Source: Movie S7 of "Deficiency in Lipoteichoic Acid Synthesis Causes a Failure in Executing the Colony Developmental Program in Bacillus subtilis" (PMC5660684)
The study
The authors film Bacillus subtilis colonies growing from single cells on solid medium and ask which genes matter in the first hours. Earlier work from the group described wild-type colonies starting as cell chains arranged in a Y shape with extending arms. One gene studied here is ltaS, which encodes the major lipoteichoic acid synthase; lipoteichoic acid is a cell envelope polymer.

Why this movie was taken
To follow the lineage of chosen cells in a colony lacking ltaS (strain GM41, ΔltaS, rplA-Dronpa), on solid LB at 37°C. Dronpa is a photoactivatable protein: its fluorescence is bleached throughout the colony, then switched on by light in cells at the tips of arms, so green marks those cells and their descendants. Red is propidium iodide, which preferentially enters damaged or dead cells. Grey is transmitted light (phase contrast). Single overlaid panel, confocal microscope; images stated as every 15 min over 2.5 h. No clock or scale bar is visible in the two frames seen.

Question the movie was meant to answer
What becomes of the marked tip cells and their descendants as the mutant colony develops?

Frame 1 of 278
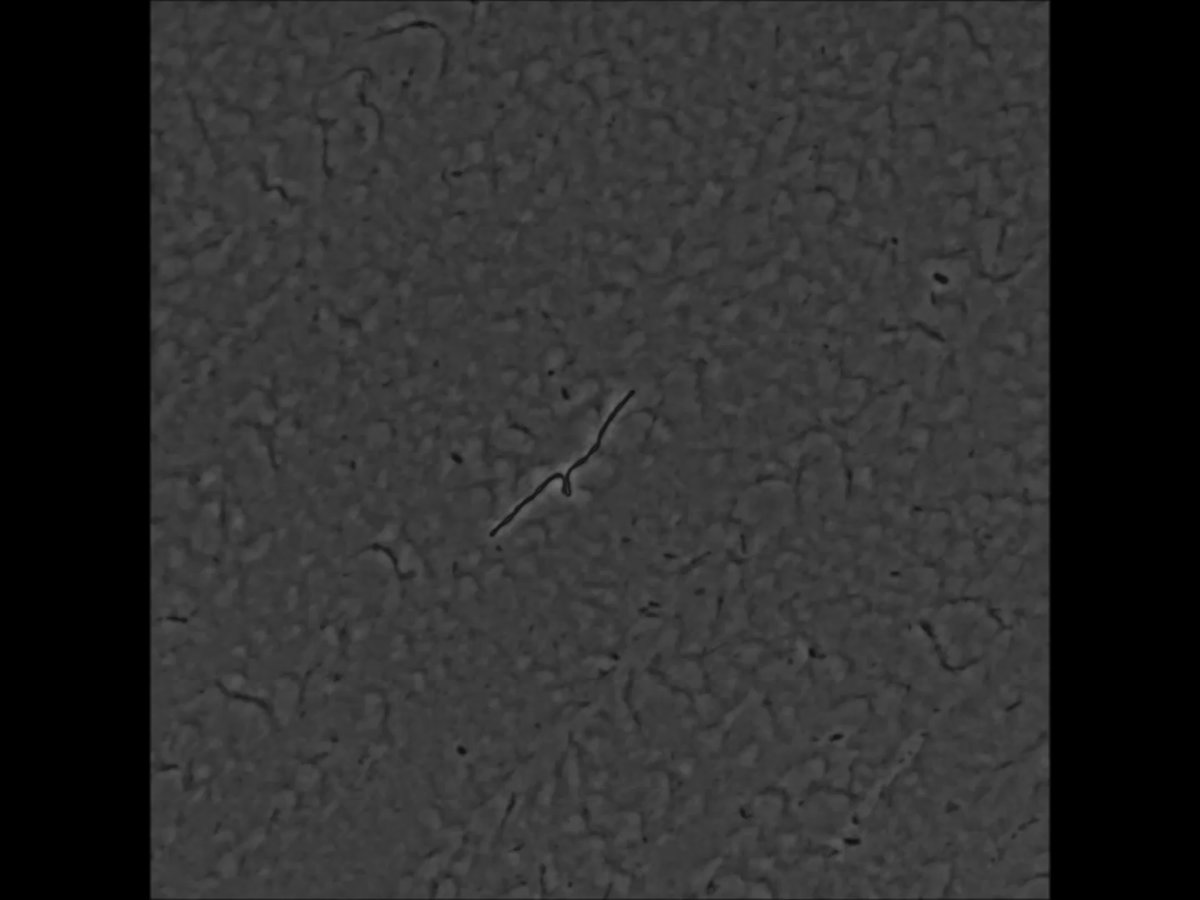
A single founder has grown into one chain of ΔltaS cells on the agar, still early in colony building. After dividing, *B. subtilis* daughters stay joined until autolysins cut the wall between them, so growth all along a chain pushes its free ends outward. The two fairly straight arms fit this, and the tight hairpin fold between them is probably where compression, resisted by friction with the agar, made the chain buckle. Such a fold could seed a third arm, as in the wild-type Y, but a single frame cannot show that. Individual septa are not resolved, so I cannot tell short linked cells from long filaments.

LtaS builds lipoteichoic acid, a membrane-anchored polymer; in other work, its loss disturbs division, ion balance and envelope integrity. The experiment asks whether tip cells lacking it keep extending the arms, and whether their descendants survive. Dronpa is fused to ribosomal protein L1 (RplA), so switched-on molecules should pass to daughters and dilute with growth, although newly made Dronpa could add signal.

No Dronpa signal is visible yet, consistent with bleaching before tip activation. No propidium iodide signal is visible either, so there is no sign of membrane failure along the chain.

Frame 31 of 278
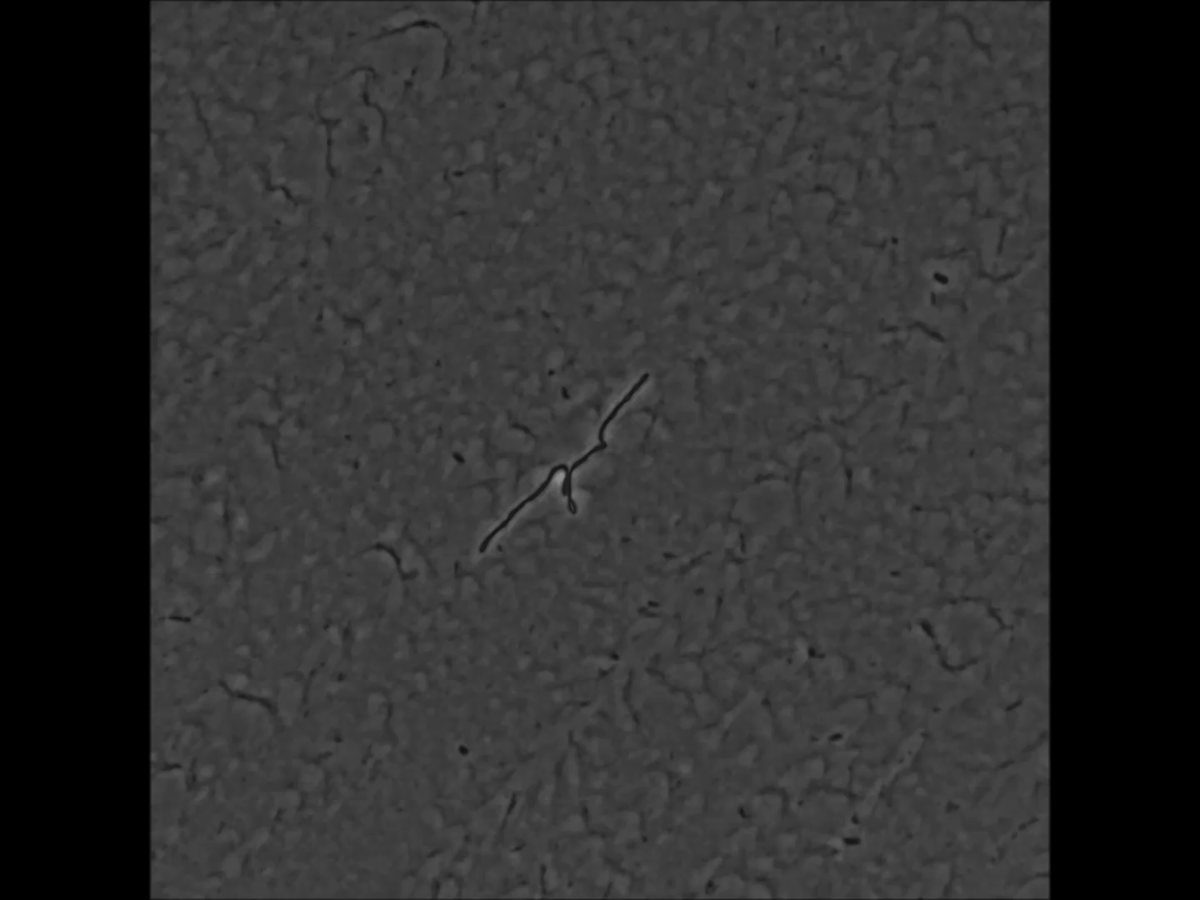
The mutant chain is growing along its length and turning part of that growth into folding. Both free ends have moved outward along their original lines by similar amounts, while the hairpin has deepened into a closely paired double strand with a small open loop at its end. The fold has roughly doubled in length, whereas the whole chain is only about a third longer. Growth of its own cells therefore probably cannot account for it, and the flanking cells are likely being pushed in as agar friction resists the sliding arms. The end loop probably stays open because the stiff cell walls resist tighter bending.

This supports the idea that a buckle seeds the third arm of a Y, one whose tip is a bend rather than a chain end. A slight bend in one arm has also sharpened into a kink, probably a second buckling site, perhaps at a septum.

With neither Dronpa nor propidium iodide signal visible, tip fate remains untested, and losing LtaS has not stopped early elongation.

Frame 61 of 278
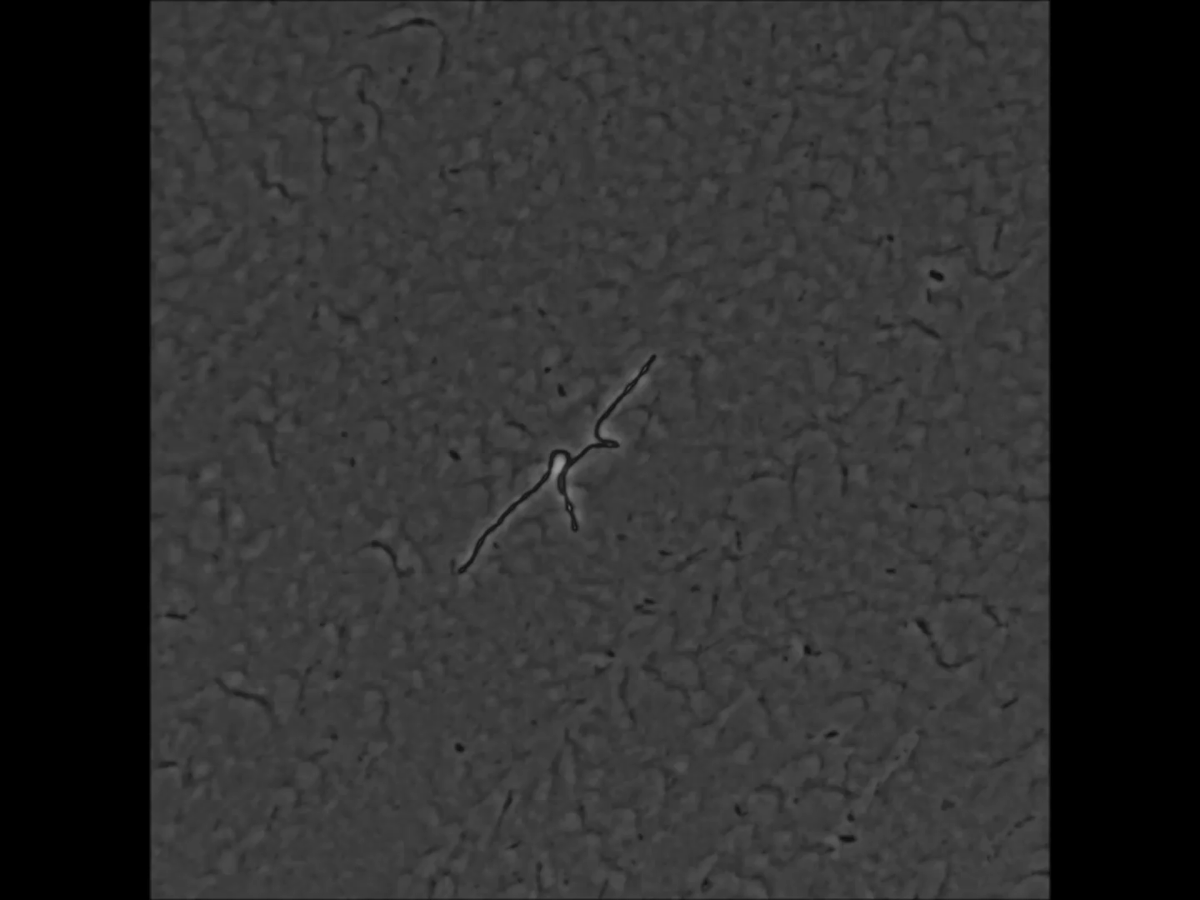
The ΔltaS chain is still elongating, and its compressed regions are becoming side branches. Both free ends have advanced, and the kink in one arm has become a short second hairpin, supporting the earlier reading that it was a buckling site. The original hairpin has also lengthened, while its base bows outward around an open gap, as expected if growing flanks feed in more chain than can slide away. The order of folding cannot be resolved, because the change arrives as essentially one step.

The first hairpin's end loop has mostly closed, with small gaps left behind its tip, so wall stiffness resisted bending less than I suggested. Its strands may be crossing or twisting together.

Similar gaps near the free end beyond the new fold hint at two strands side by side. The end may have folded back, or the chain may have broken and slid past itself.

With neither Dronpa nor propidium iodide signal visible, lineage tracking has not begun and no membrane damage is evident.

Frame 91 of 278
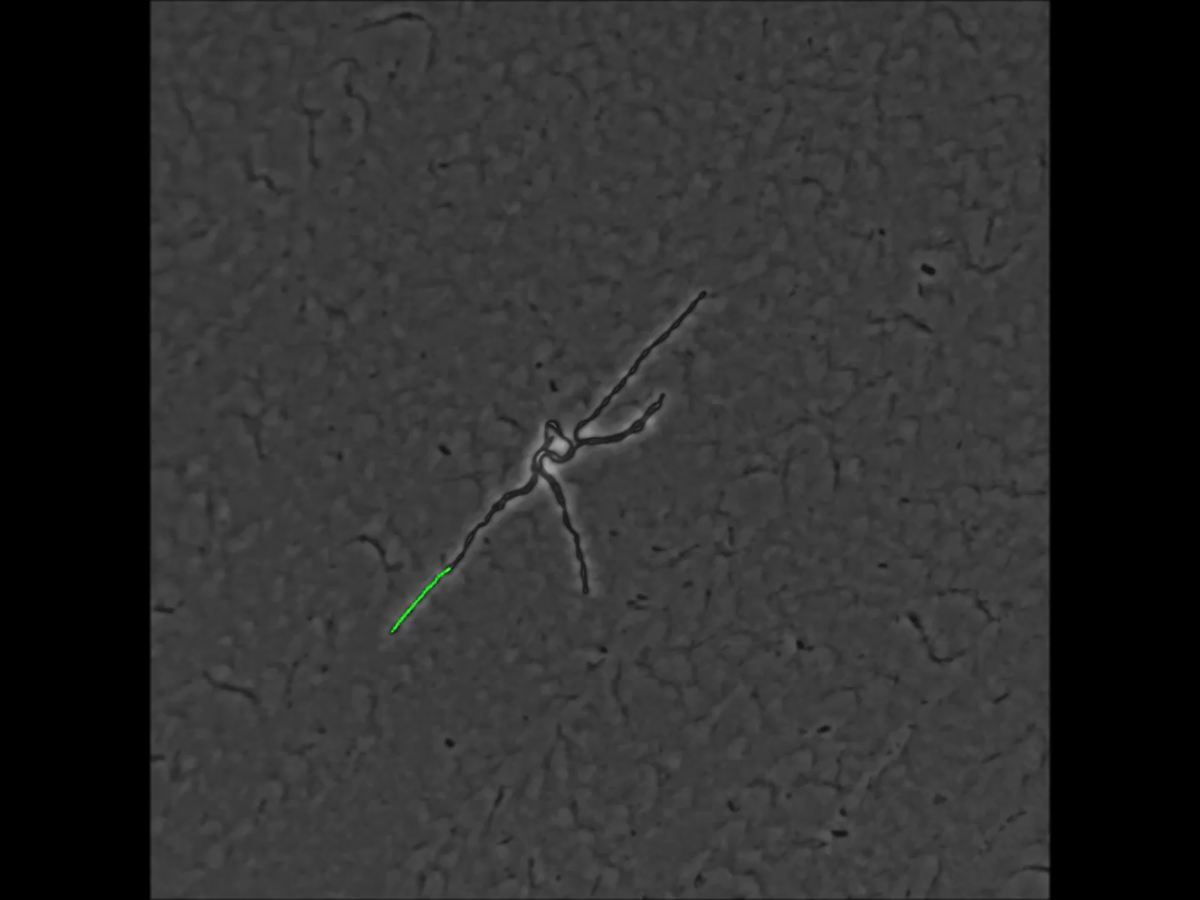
Lineage tracking has begun: Dronpa has been switched on in cells at one free end, and they are growing as the arm's leading segment. Once marked, the segment lengthens about 1.7-fold as one unbroken, straight run, while its inner boundary moves outward less than half as far. Roughly two-thirds of the tip's later advance therefore comes from growth of the marked cells, with the rest pushed from behind. The sharp boundary argues against mixing with unmarked neighbours.

Nearer the centre, growth is going largely into folding. Both hairpins have become long side arms, the open base has crossed into a knot of small loops, and the unmarked part of the marked arm looks paired and intertwined. Compression should be lowest at a free end and build inward, which probably keeps the tip straight.

Gaps now run along much of the opposite arm, supporting two strands there; what I called its free end may be a fold.

No propidium iodide signal is visible, so loss of LtaS has neither stopped tip growth nor detectably killed cells.

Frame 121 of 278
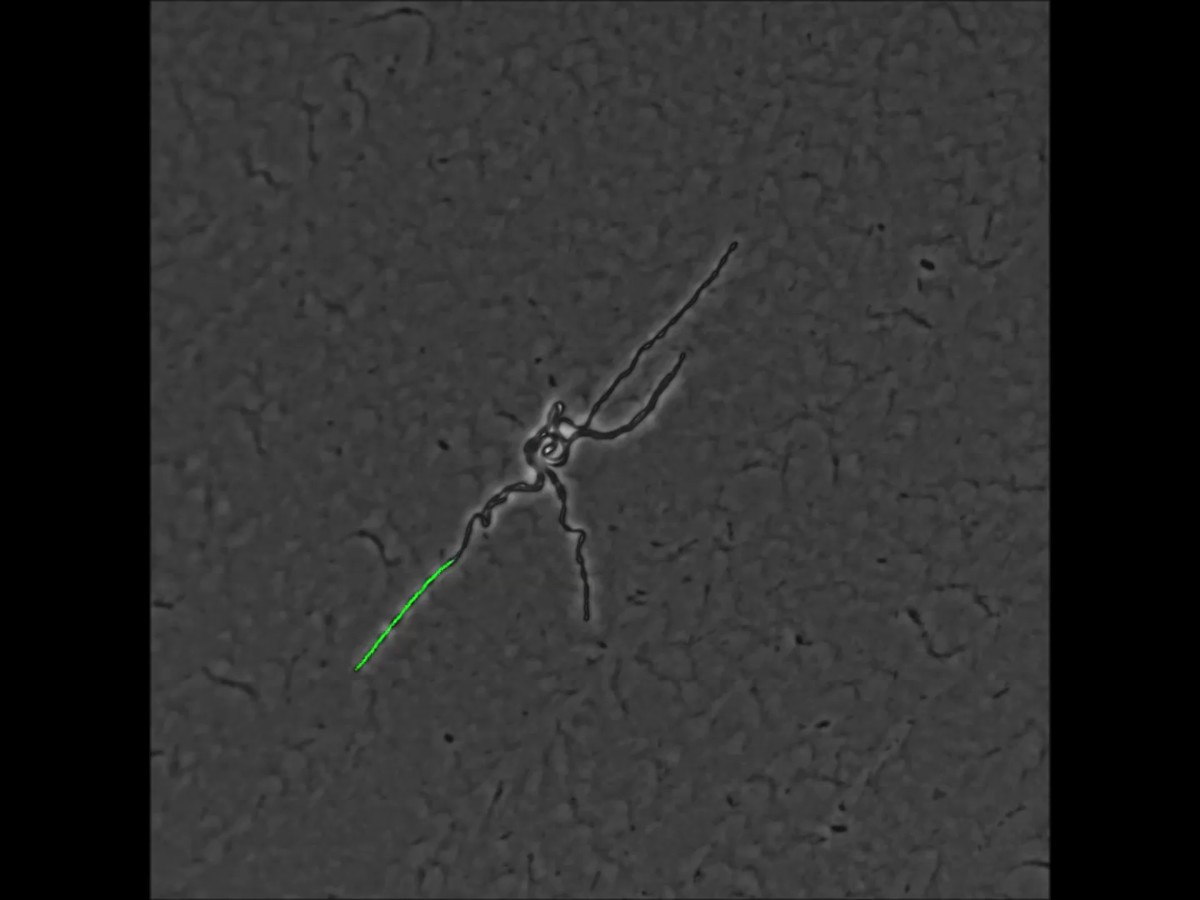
The marked tip cells now drive all of their arm's advance. The Dronpa segment has lengthened about 1.75-fold, unbroken and almost straight, while its inner boundary has hardly moved, slipping only slightly toward the centre. Descendants therefore still hold the tip, and well over nine-tenths of their added length carries it outward, with no net push left from the cells behind. Over this single 15-minute imaging step the segment would double in about 19 minutes, so losing LtaS has not visibly slowed these cells.

The unmarked cells behind are still growing but are probably caught between a boundary that will not yield and the crowded centre: their paired strands have buckled into a small side loop. The unmarked arm nearest the marked one has also kinked, and its tip advanced only a little more than half as far as the marked tip. Centrally, the chain has wound into a tighter coil, as expected where growth cannot slide outward.

No propidium iodide signal appears, even in these sharply bent regions, so bending has not detectably breached the envelope.

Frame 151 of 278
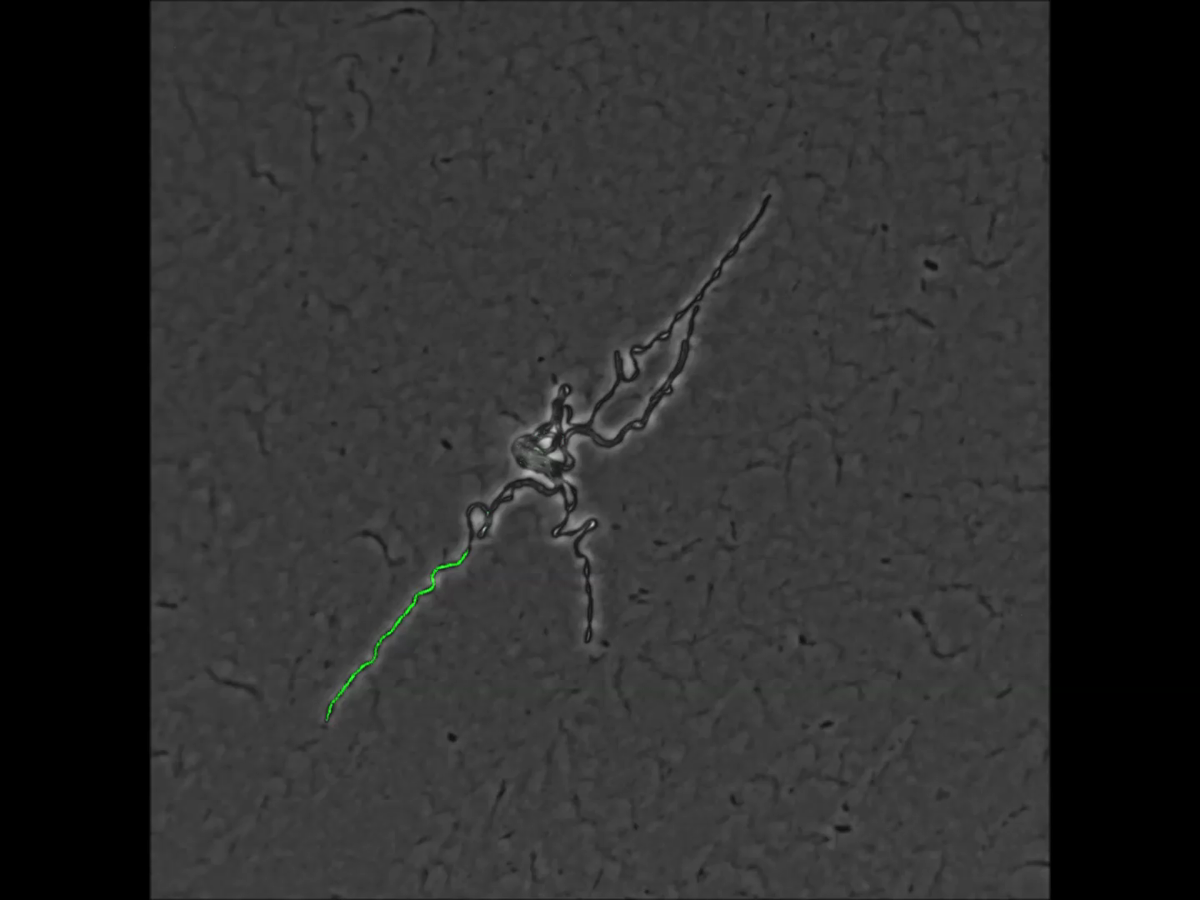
The marked tip cells keep extending the arm, but the segment is now long enough to buckle under its own growth. Its Dronpa-labelled contour lengthened about 1.6-fold in one 15-minute imaging step, a doubling time near 23 minutes, so growth remains fast. Nearly two-thirds of the added length advanced the tip. About a seventh pushed the inner boundary back toward the centre, where the unmarked side loop widened, and the rest went into waves. These bends are sharpest near the boundary, as expected if friction accumulates inward, though the outer part is no longer perfectly straight either.

The longest unmarked arm advanced about as far despite a new sharp fold. The nearest arm gained less because it zigzags; its beaded gaps and terminal loop support two intertwined strands.

The central coil has become a grainy patch, probably overlapping cells leaving the surface plane. Lysis is an alternative, but no propidium iodide signal supports it.

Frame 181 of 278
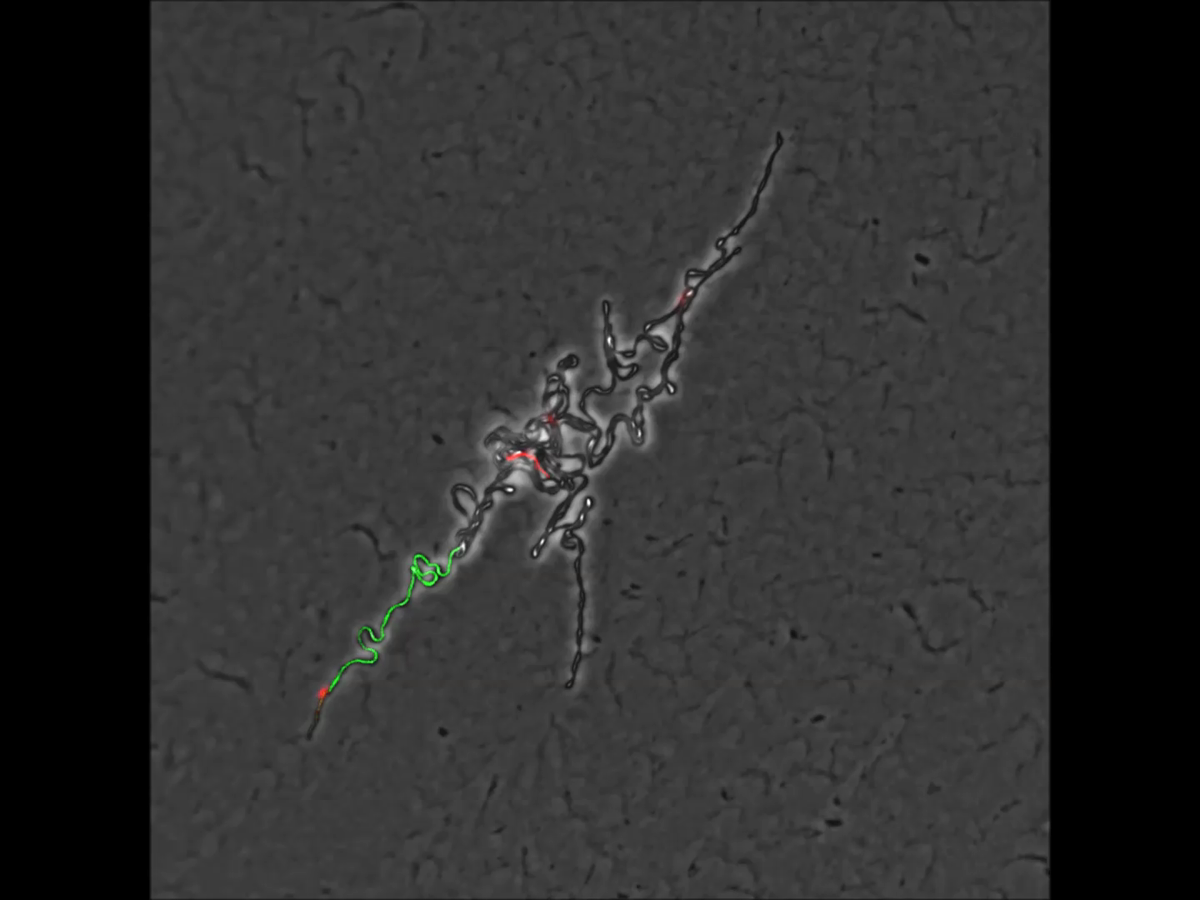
The marked arm has slowed and then ΔltaS cells have begun losing envelope integrity, including marked cells at its tip. Two images fall in this interval, and their order matters. In the first, the whole segment is still Dronpa-bright, free of propidium iodide and about 1.4 times longer, yet its tip gained less than half its previous step because growth went into wide bends. By the second, the outermost cells have largely lost Dronpa, propidium iodide marks the border with cells that still have it, and the tip has almost stopped. Those tip cells probably opened their membranes and leaked contents, leaving a darker remnant attached. The dead end may now be a passive load, but it cannot easily explain a slowdown already present; drag along the lengthening segment, or cells failing before propidium iodide can enter, are alternatives.

Over the same two steps, two unmarked arms gained about twice as much. Surviving Dronpa cells fold into tight loops while their inner boundary shows little net movement.

Propidium iodide appeared first, faintly, in a central strand, then brightened along a continuous curved stretch, either a long filament or linked cells failing together. This strengthens the lysis reading of the grainy patch, at least in part. Weaker spots lie elsewhere in the centre and on the longest arm. Death at a free end suggests that crowding is not required; fragile envelopes lacking normal lipoteichoic acid are a likely cause.

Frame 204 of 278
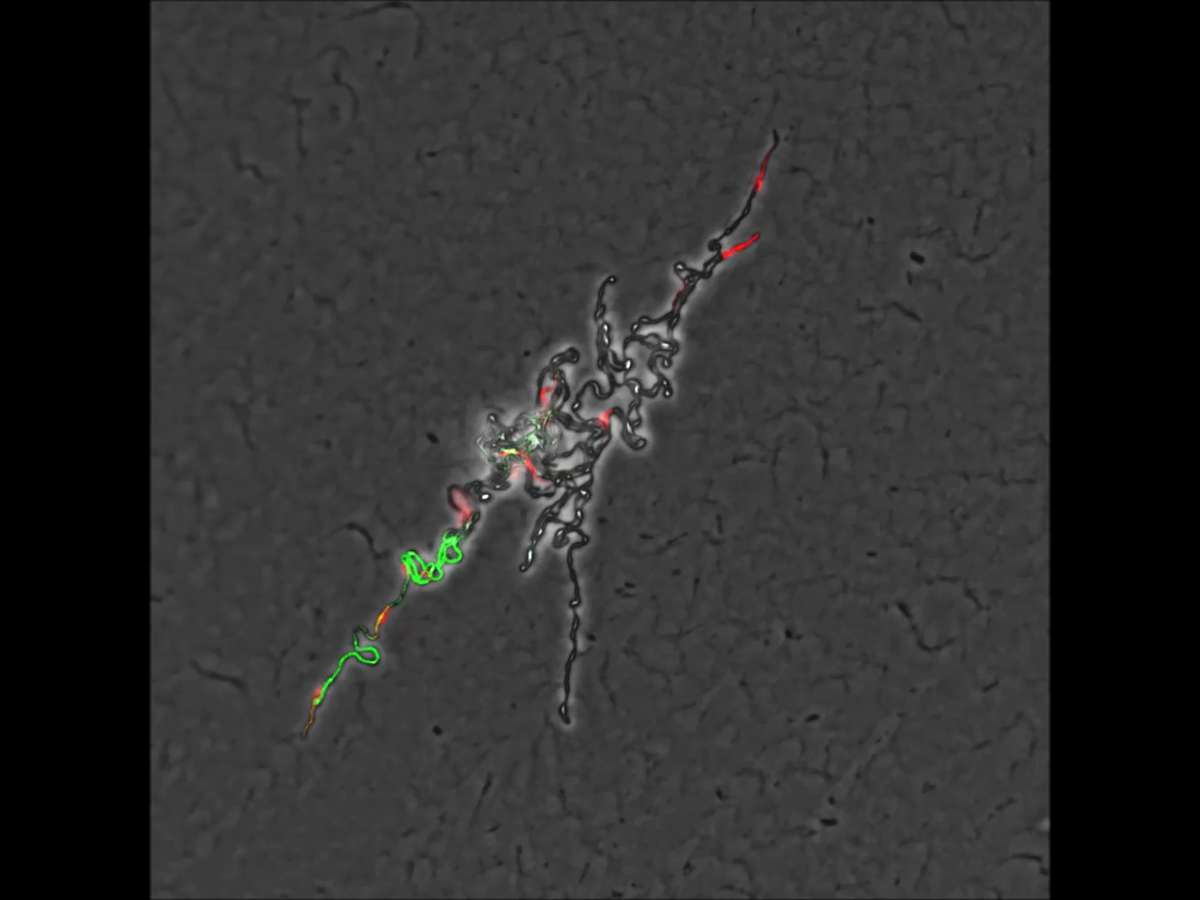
Envelope failure is now scattered through the ΔltaS colony and has split the marked lineage. A middle stretch of the Dronpa segment has dimmed and partly taken up propidium iodide, leaving survivors on both sides. Those nearest the centre still grow, but only into a denser coil, which itself now holds two small propidium iodide spots. The outermost tip has not advanced, and its dim remnant now takes up a little dye.

The longest arm's tip has also stalled, with damage just behind it. The branch lying beside it, probably the end of the second hairpin, lengthened but is now strongly stained. By contrast, the unstained arm nearest the marked one keeps extending. Stalled tips and failing cells therefore tend to go together. Lysed cells no longer grow and, without turgor, probably transmit push poorly, but the marked arm had slowed before its tip was damaged, so failure need not be what first stops an arm.

In the unmarked side loop, propidium iodide is hazy and spreads between the strands, suggesting DNA released by lysis. Faint Dronpa-channel signal in the grainy centre is not connected to the marked cells, so it is probably reactivated or new Dronpa, or scatter or autofluorescence, rather than migrated descendants.

